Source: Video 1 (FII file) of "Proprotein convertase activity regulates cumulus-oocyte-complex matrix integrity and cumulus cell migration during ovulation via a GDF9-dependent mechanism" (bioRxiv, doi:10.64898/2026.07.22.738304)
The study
The authors use inhibitors of proprotein convertases (PCSKs, enzymes that cleave other proteins) to test what these enzymes do in mouse cumulus-oocyte complexes (COCs), an oocyte surrounded by cumulus cells, during maturation in culture.

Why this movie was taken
It belongs to a set of parallel cultures comparing a vehicle control (DMSO), a pan-PCSK inhibitor (PCI) and a PCSK3 (furin) inhibitor, FII. From the file name, this is the FII group, 10 µM, present throughout; the frames carry no treatment label, so this is inferred. COCs are from CD-1 mice, in medium with serum and EGF made to promote COC expansion. Brightfield, no fluorescent marker, in an EmbryoScope+ time-lapse incubator. Layout: 16 numbered wells in a 4 by 4 grid, one COC per microwell. The printed clock runs from 0.2 to 16.4 h over 85 frames, about 12 min apart (the methods say 10 min). No scale bar.

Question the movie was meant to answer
How do the COC and its cumulus cells change in shape, extent and position over about 16 h of culture with this inhibitor?

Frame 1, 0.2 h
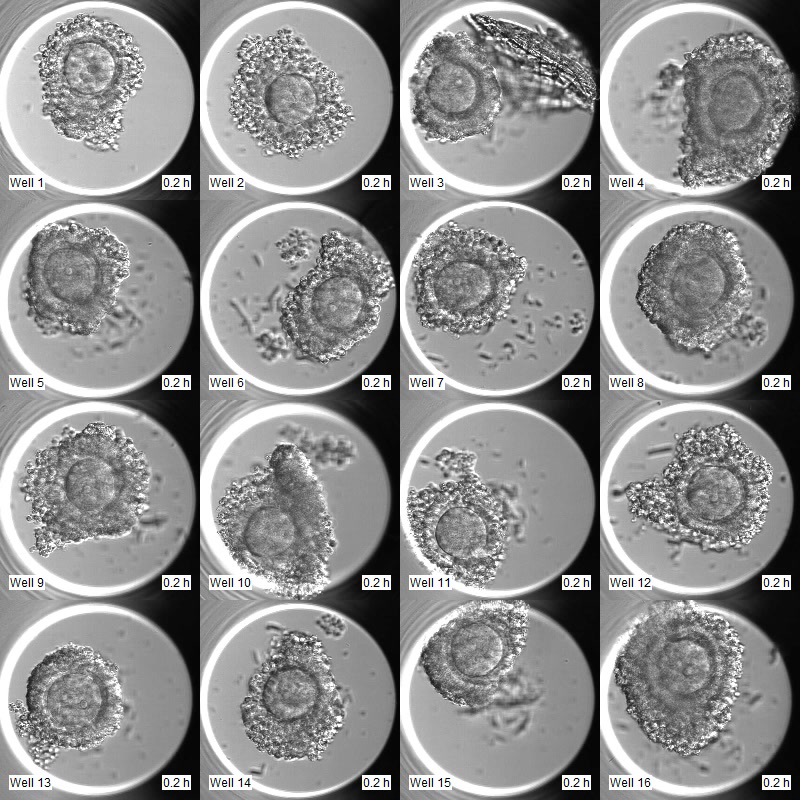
Each well holds one mouse cumulus-oocyte complex: a large oocyte inside its zona pellucida, wrapped in several layers of small somatic cumulus cells. In other work, cumulus cells feed the oocyte through gap junctions on projections that cross the zona, and help hold it in meiotic prophase. EGF-receptor signalling, with oocyte factors such as GDF9, then makes them secrete hyaluronan, which serum-derived heavy chains crosslink into an elastic matrix that spreads the cells apart, while the oocyte resumes meiosis. Furin cleaves many precursors in the secretory pathway and at the cell surface, including growth factors, integrins and metalloproteases. If this is the furin-inhibitor group, the culture asks which cumulus behaviours need that cleavage.

At 0.2 h the complexes are unexpanded. Cumulus cells sit packed against the oocyte, dense enough in wells 4, 8 and 16 to blur it, with rounded cells along the margin. Coat size and shape already differ, including the lobe in well 12, and loose cell clumps lie nearby, probably from isolation, so each complex is best compared with itself. A small round body inside several oocytes, such as wells 12 and 16, is probably the nucleolus of an intact germinal vesicle, which would mean meiosis has not yet resumed.

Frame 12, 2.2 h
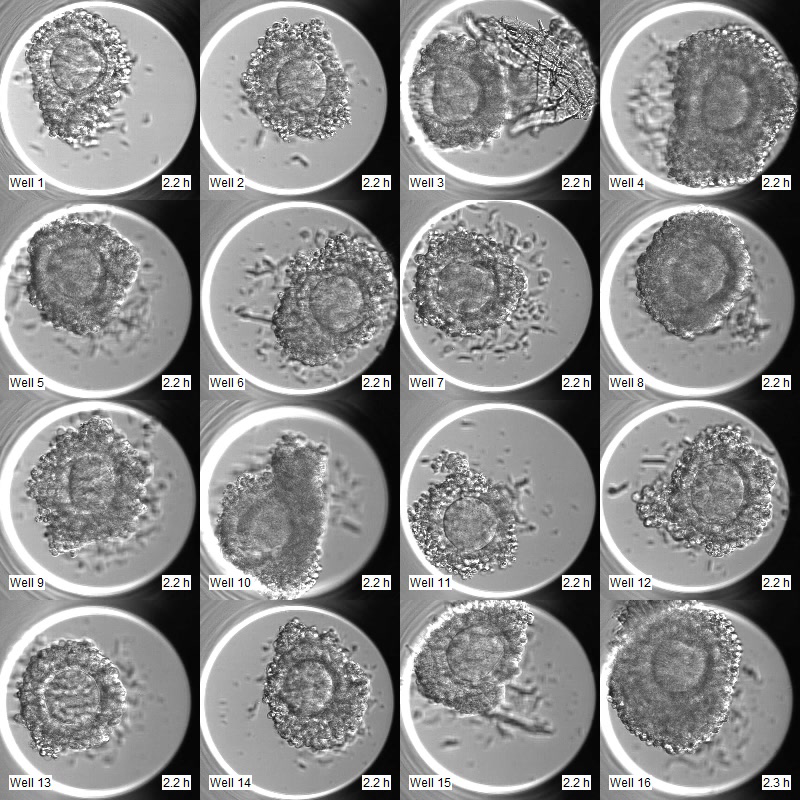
The cumulus coats are tidying and re-adhering before they expand. In wells 2, 8 and 12 the outline smooths and fills in while its area stays within a few per cent, so any pulling together is slight; well 12's lobe shortens toward the main coat. Cumulus cells are probably re-forming contacts after isolation, perhaps with some actomyosin tension. Loose clumps join the complexes: in wells 6, 10 and 14 they lie apart at 0.2 h, touch the coat by about 0.5 to 0.7 h and merge into its margin within the next hour or so, as expected if these cells keep working adhesion molecules. Well 8's clump stays separate.

Around well 7, elongated bodies multiply mainly between 0.5 and 1.7 h, then persist near the coat. They look like somatic cells attaching to the well floor, spreading and crawling, so some of the loose material noted earlier is probably living cells. Their origin, coat or clumps, is unclear.

The presumed nucleoli go early: last clear at about 0.7 h in well 11 and 0.9 h in well 16, and absent afterwards. That fits germinal vesicle breakdown, which in other denuded mouse oocytes comes about 1.0 h after culture starts (PMC10239409), although focus and overlying cells could contribute. The lack of obvious expansion says little about furin yet, because hyaluronan matrix usually takes hours to build.

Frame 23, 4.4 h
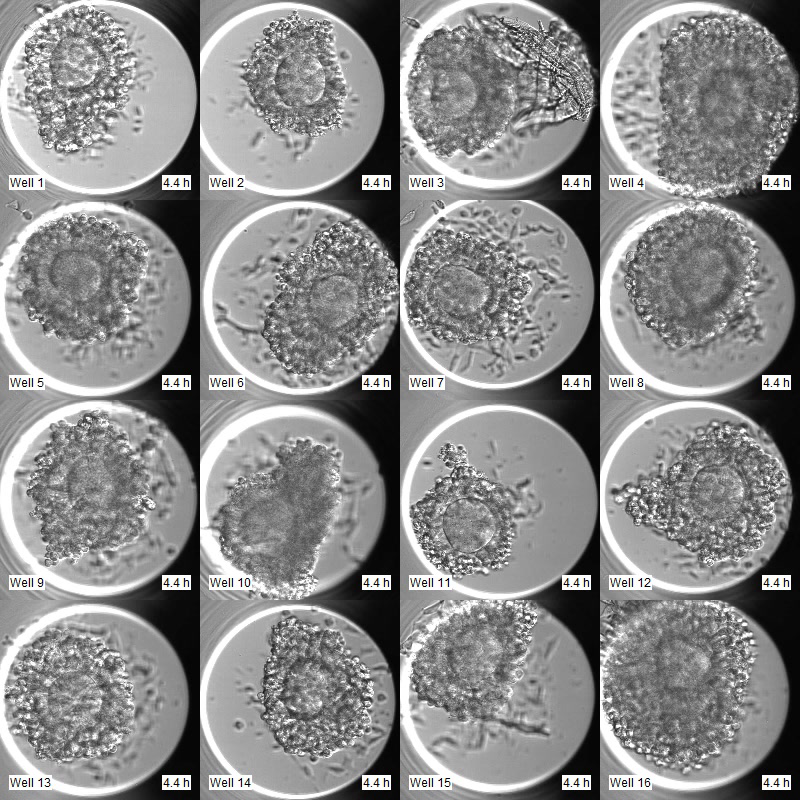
Many cumulus coats have switched from tidying their outlines to spreading and loosening, probably the start of expansion. Well 13 shows it best: its coat widens steadily, mostly before about 3.6 h, and the cells become more separately outlined. Coats in wells 5, 6, 12 and 16 also enlarge, and well 1 looks looser. In other mouse cultures, hyaluronan synthesis begins within a few hours of EGF-receptor stimulation, so new matrix could be pushing the cells apart. Flattening of the coat onto the well floor would also widen it in this view.

The response is uneven: wells 2 and 11, with thinner coats, barely enlarge. Well 12's lobe broadens and reaches outward again, so its earlier shortening was temporary. Around well 7, elongated cells spread farther out while the coat bulges toward them, consistent with continued crawling.

Some cells also leave the microwells. Single cells appear at the rims of wells 5 and 7 at about 3 h and of well 3 soon after, where none lay before, and by 4.4 h lie outside with pointed, spread shapes, so they have probably climbed over the edge.

If this is the FII group, early loosening and crawling can begin with furin inhibited, but only the control can show whether they are slowed. The oocytes' meiotic stage remains unclear beneath the cells.

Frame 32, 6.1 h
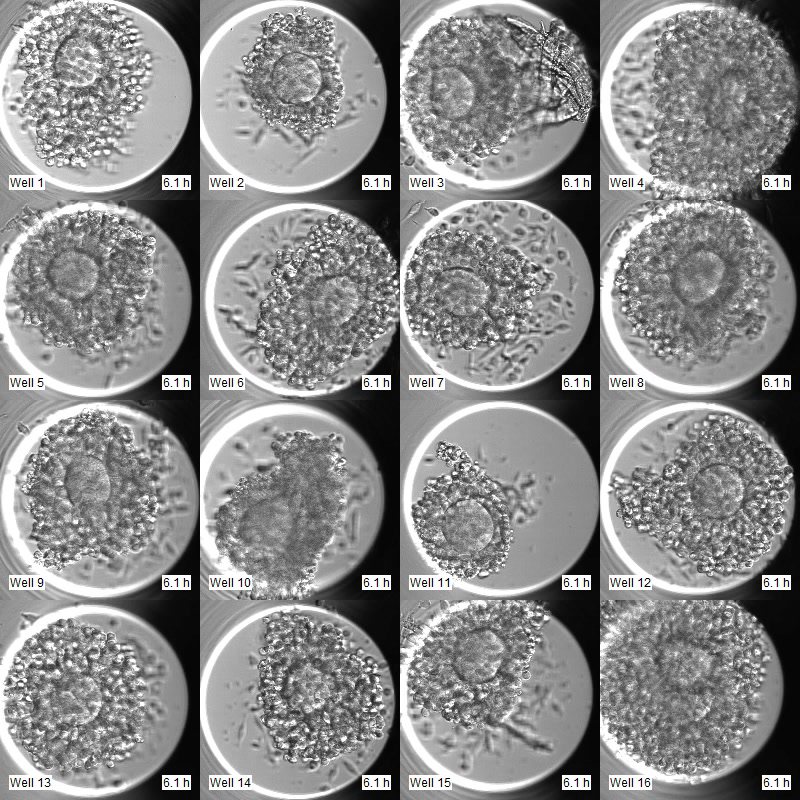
Expansion is now clearly under way in most complexes: the cumulus cells are moving apart throughout the coat. Coats in wells 1, 8, 13, 15 and 16 widen gradually, and cells in wells 12, 13 and 14 become individually outlined with gaps between them. They stay rounded while separating, which favours swelling of new matrix over flattening onto the floor. Hyaluronan made by HAS2 is the likely driver; in other work, TSG-6 transfers serum heavy chains onto it and pentraxin 3 helps stabilise the network. Oocytes in wells 8 and 15 become easier to see, probably through thinner overlying packing, though focus may contribute.

The response remains uneven. Wells 2 and 11 barely enlarge, and well 10 stays dense, so starting coat thickness alone does not predict response. Elongated cells persist around wells 2, 6 and 7, showing substrate attachment alongside expansion.

If this is FII, furin inhibition has not blocked this stage, although incomplete inhibition or redundant convertases could explain that.

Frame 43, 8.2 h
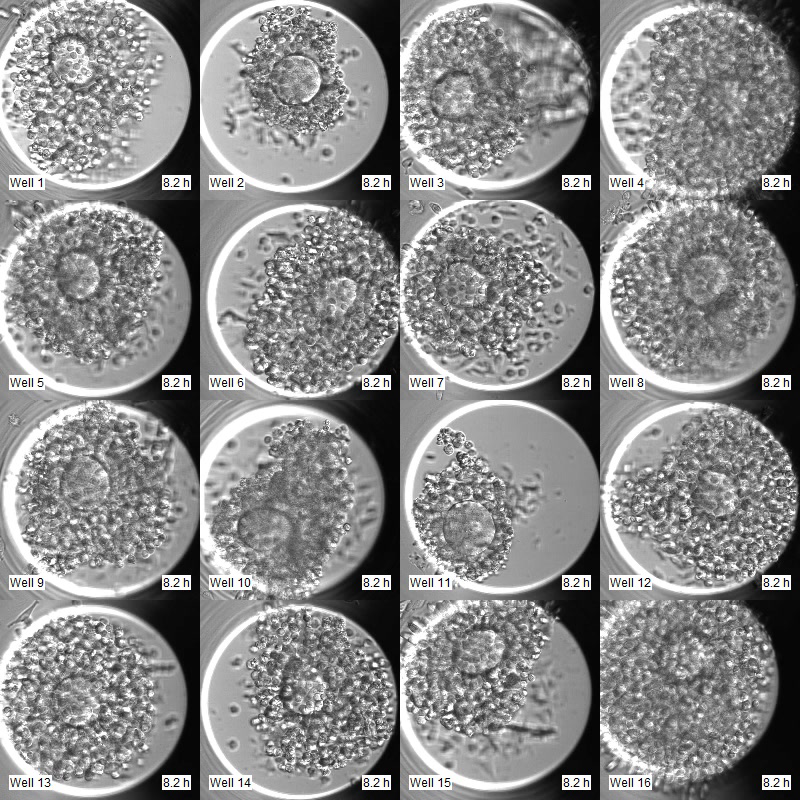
Matrix-driven expansion is still advancing and now reaches complexes that lagged. In well 12 the main coat widens gradually and fills much of the notch beside its lobe. Coats in wells 8, 9, 13 and 14 also spread, with rounded cells farther apart, as expected if hyaluronan continues to accumulate and swell. Well 10, dense earlier, begins to show separate cells at its margin, so it was probably slow rather than unresponsive. Wells 2 and 11 still enlarge little, although cells in well 11's projecting arm separate.

The largest coats may also be growing upward. Cells now lie beyond the rims of wells 4, 8 and 16; at well 16 they appear between 6.1 and 7.3 h, as its coat reaches the wall. Cumulus cells also appear sharply over the oocytes in wells 1, 7, 12 and 15, which fits a deeper coat, though a focus shift could do the same; this weakens my earlier inference that packing thinned over the oocyte in well 15.

Around wells 2, 6 and 7, several elongated floor cells look shorter or rounder, probably loosening adhesion, though focus may contribute. If this is FII, furin inhibition still permits sustained expansion; its rate needs the control.

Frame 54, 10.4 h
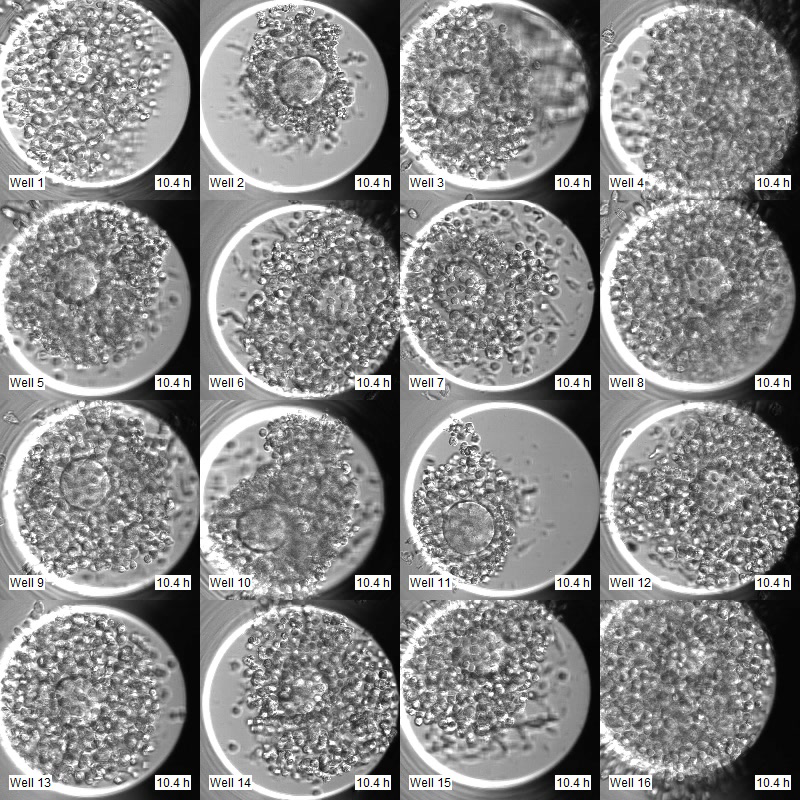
The cumulus matrix is still loosening the complexes, but the coats now gain little width, so expansion seems to be slowing at their edges. In wells 12 and 13 they spread only slightly farther, and well 12's lobe is now nearly continuous with its main coat. Hyaluronan synthesis may be tapering, or spread may be going upward, unseen here. The microwell walls could also limit the largest coats, such as wells 8 and 16.

The late responders keep moving. Cells at well 10's margin separate further. In well 11 the coat loosens gradually around the oocyte, and the cells at the tip of its arm become a cluster of distinct rounded cells joined by a narrow neck, as if sparse matrix or contacts still tether them. Thin coats can therefore loosen without enlarging much.

Elongated cells remain around wells 2, 6, 7 and 15, so the shortening noted earlier was not general detachment. Meiotic stage remains unresolved. If this is FII, slowing cannot be attributed to furin inhibition without the control.

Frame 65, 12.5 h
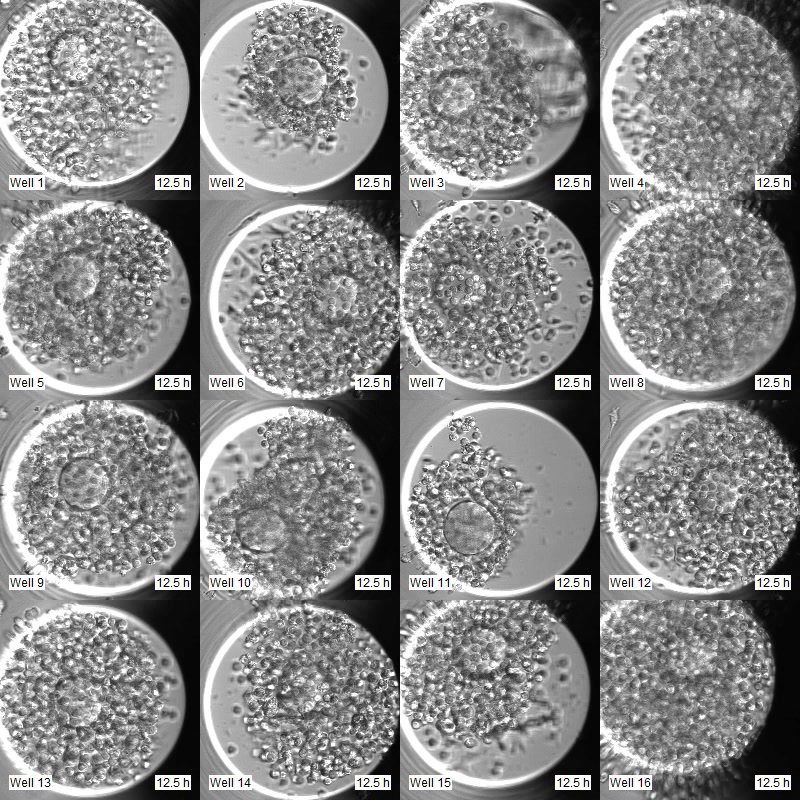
Matrix-driven expansion now shows mainly as internal loosening, while most coats have nearly reached a plateau in width. Coats in wells 5, 8, 9, 13 and 16 barely change, so matrix addition and swelling are probably near balance with elastic resistance or, in the fullest wells, the walls. The late responders continue: well 10's coat resolves gradually into separate cells well inside its margin, and well 11's upper coat opens and broadens slightly around the base of its arm, whose tip cluster stays attached. Their slower timing could reflect weaker EGF or oocyte-factor responses, or less matrix per cell.

Around well 7, long crawling cells give way mostly to rounded cells between about 10.8 and 11.7 h, and few long ones return. They have probably weakened their grip on the floor, though focus could contribute. Well 15 now has rounded cells beside its coat among longer ones, while many near well 6 are still elongated, so the change is not synchronous.

One cell can be followed out of well 12. It sits at the rim at 10.4 h, clears it by 11.3 h, is rough and rounded at 11.5 h, and has spread with pointed processes by 11.9 to 12.5 h. So at least some cells outside the wells crossed the wall, and a rough, rounded cell can still spread again. Whether furin inhibition affects such adhesion needs the control.

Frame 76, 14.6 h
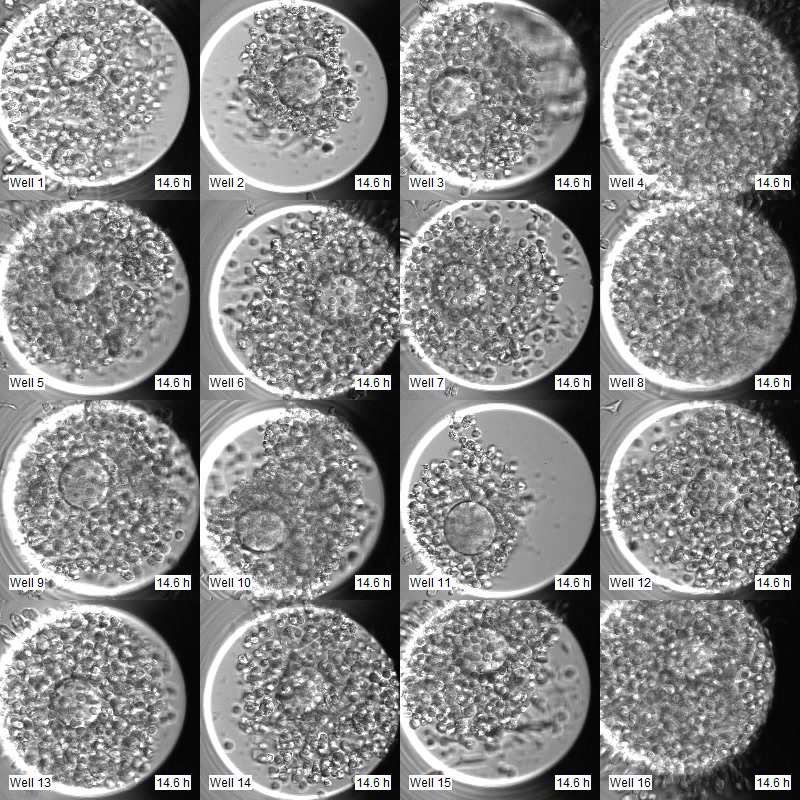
The cumulus matrix now mostly holds its expanded form: wells 8, 13 and 16 keep their extent and cell spacing, with no retraction or large-scale shedding of the coat. That persistence suggests the hyaluronan network stays sufficiently crosslinked to carry the cells, although the filled wells could also help confine them.

Well 4 breaks the plateau. The gap beside its coat, held since about 8 h and occupied only by floor cells, begins to fill with rounded cells from about 14 h. Its matrix may be swelling again or becoming softer and letting cells slide out; the movie does not yet separate these. Elsewhere late loosening is gradual: well 11's upper coat opens toward the empty side, individual rounded cells project from its margin, and the arm's tip cluster remains tethered. Well 10's right margin also separates slightly further.

Some floor cells are still active. The cell outside well 12 rounds up by 12.9 h, then sends out pointed processes again by 14.0 to 14.6 h, probably shifting its adhesions to crawl. Around well 6 the long floor cells give way mostly to rounded ones by 13.5 to 14.6 h, following the change at well 7, where a few elongated cells remain.

Well 11's oocyte outline is sharp, probably helped by focus, but no polar body is clear, leaving its meiotic stage unresolved. If this is FII, the expanded state largely persists with furin inhibited; its normality needs the control.

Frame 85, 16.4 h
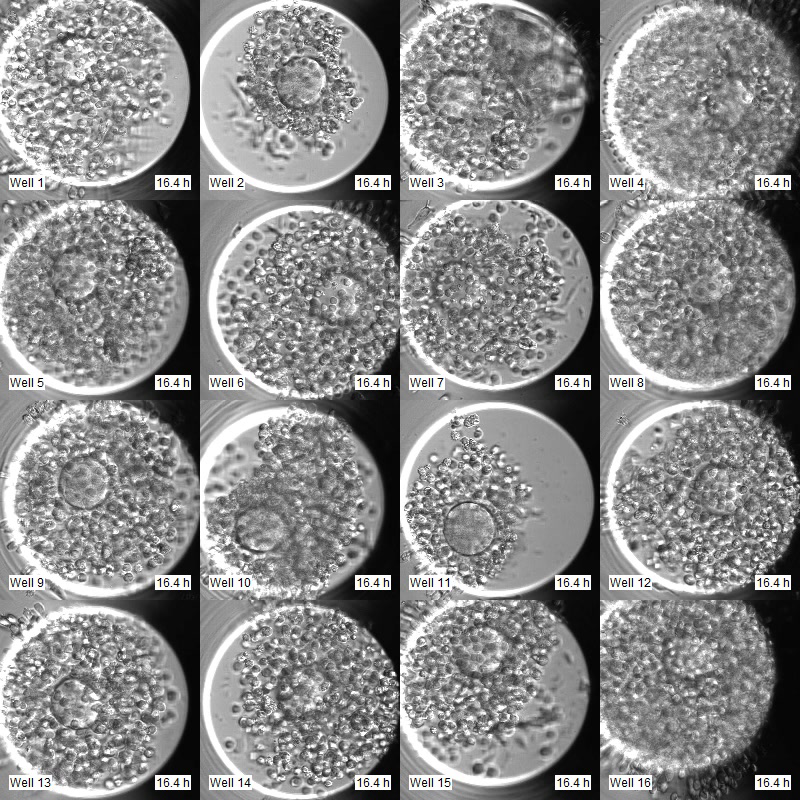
Most cumulus matrices end the culture holding their expansion, but well 4's appears to be giving way. Its coat runs across the remaining gap to the wall by about 15.5 h, its cells then lose their sharp, evenly spaced outlines, and part of the oocyte border shows through by 16.4 h; its picture changes from frame to frame faster than in any other well. Cells are probably sliding outward and settling as the matrix softens, although focus could add to the blur. Well 3's coat also spreads over the neighbouring fibre. Coats in wells 8, 13, 14 and 16 keep their width, and none retracts. Well 11's margin opens slightly more toward the empty side, while its tip cluster stays tethered. Cells now partly cover the oocyte in wells 1 and 5, so the coats may still be rearranging in depth, though focus could explain this.

The cell outside well 12 shortens to a spindle at 14.8 h and is rounded, rough and granular from 15.3 h to the end. It had rounded and respread before, so this could be another pause, but the lasting granular surface also fits blebbing or death. Cells below well 2 look broader and longer, and elongated ones persist beside well 7.

If this is FII, furin inhibition prevented neither expansion nor local crawling. In the same study's pan-inhibitor culture every coat spreads and loosens this way from about 12 to 15 h, whereas the vehicle coats stay coherent to 15.8 h; here only well 4 clearly resembles the former. No oocyte shows a clear polar body.

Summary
In each complex, cumulus cells surround an oocyte. In other work, EGF-receptor and oocyte signals make them secrete hyaluronan, which serum-derived heavy chains crosslink into a swelling matrix, with TSG-6 and pentraxin 3 (PMC4661386). Here coat outlines first smoothed with little change in area in several wells, and loose cell clumps joined the coats in wells 6, 10 and 14 within about 1.5 h. By 4.4 h many coats were widening, and by 6.1–8.2 h rounded cells had separated through most of them, which favours matrix swelling over flattening. Widening slowed after about 8–10 h, as in untreated mouse complexes (PMC10239409), while wells 10 and 11 loosened later.

The plateau was not universal: from about 14 h well 4's coat ran across its remaining gap, then lost its even spacing, and well 3's spread over the neighbouring fibre. No coat retracted. Somatic cells crawled on the floor, and some left the wells from about 3 h; many floor cells rounded later (well 7, 10.8–11.7 h; well 6 by 14.6 h). Possible nucleoli faded by about 1 h, fitting resumed meiosis, but no polar body was clear.

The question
Most COCs changed from compact at 0.2 h to broad, loose coats by 8.2 h, and held that state to 16.4 h. Wells 2 and 11 enlarged least. Cells shifted outward with the coat, and some crawled separately. If this is FII, furin inhibition did not abolish expansion, early attachment or crawling. The vehicle culture looks similar: coat plus nearby floor cells fills a median of about 65–70% of the well at the start and about 95% by 8 h in both, and it too has clump capture, crawling, rounding and thin-coated poor responders. The pan-inhibitor culture differs: its coats expand, then from about 12–15 h all 16 loosen and spread to fill the wells, often exposing the oocyte. Only well 4 here clearly resembles that. So most coats follow the vehicle pattern, but one culture per group, confining walls, two-dimensional views and unknown inhibitor potency leave modest effects open.

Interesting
1. Cells cross the well walls: single cells at wells 3, 5 and 7 from about 3 h, many at well 4 by about 5 h and well 16 by 7.3 h, and one followed out of well 12 (10.4–11.3 h). Width would therefore underestimate expansion. Crossing is fairly sure; whether the crowds come by overflow of rising coats or by crawling is not. Test with labelled COCs, z-stacks and wider wells.

2. Well 4's late loosening may be early loss of matrix integrity, like the pan-inhibitor coats, or renewed swelling with a focus change. Moderately sure that it differs from the other wells; cause unknown. Test by extending the culture across DMSO, FII and PCI, with hyaluronan and versican staining and a gentle transfer test.

3. Floor cells rounded near well 7 and later near well 6. The vehicle culture shows similar rounding, so it probably does not depend on furin inhibition. Adhesion may weaken through altered integrins, matrix coating or local stress. Rounding is fairly sure, cause unknown. Test by tracking labelled cells with a viability dye across groups, staining active integrin β1, and adding hyaluronidase.

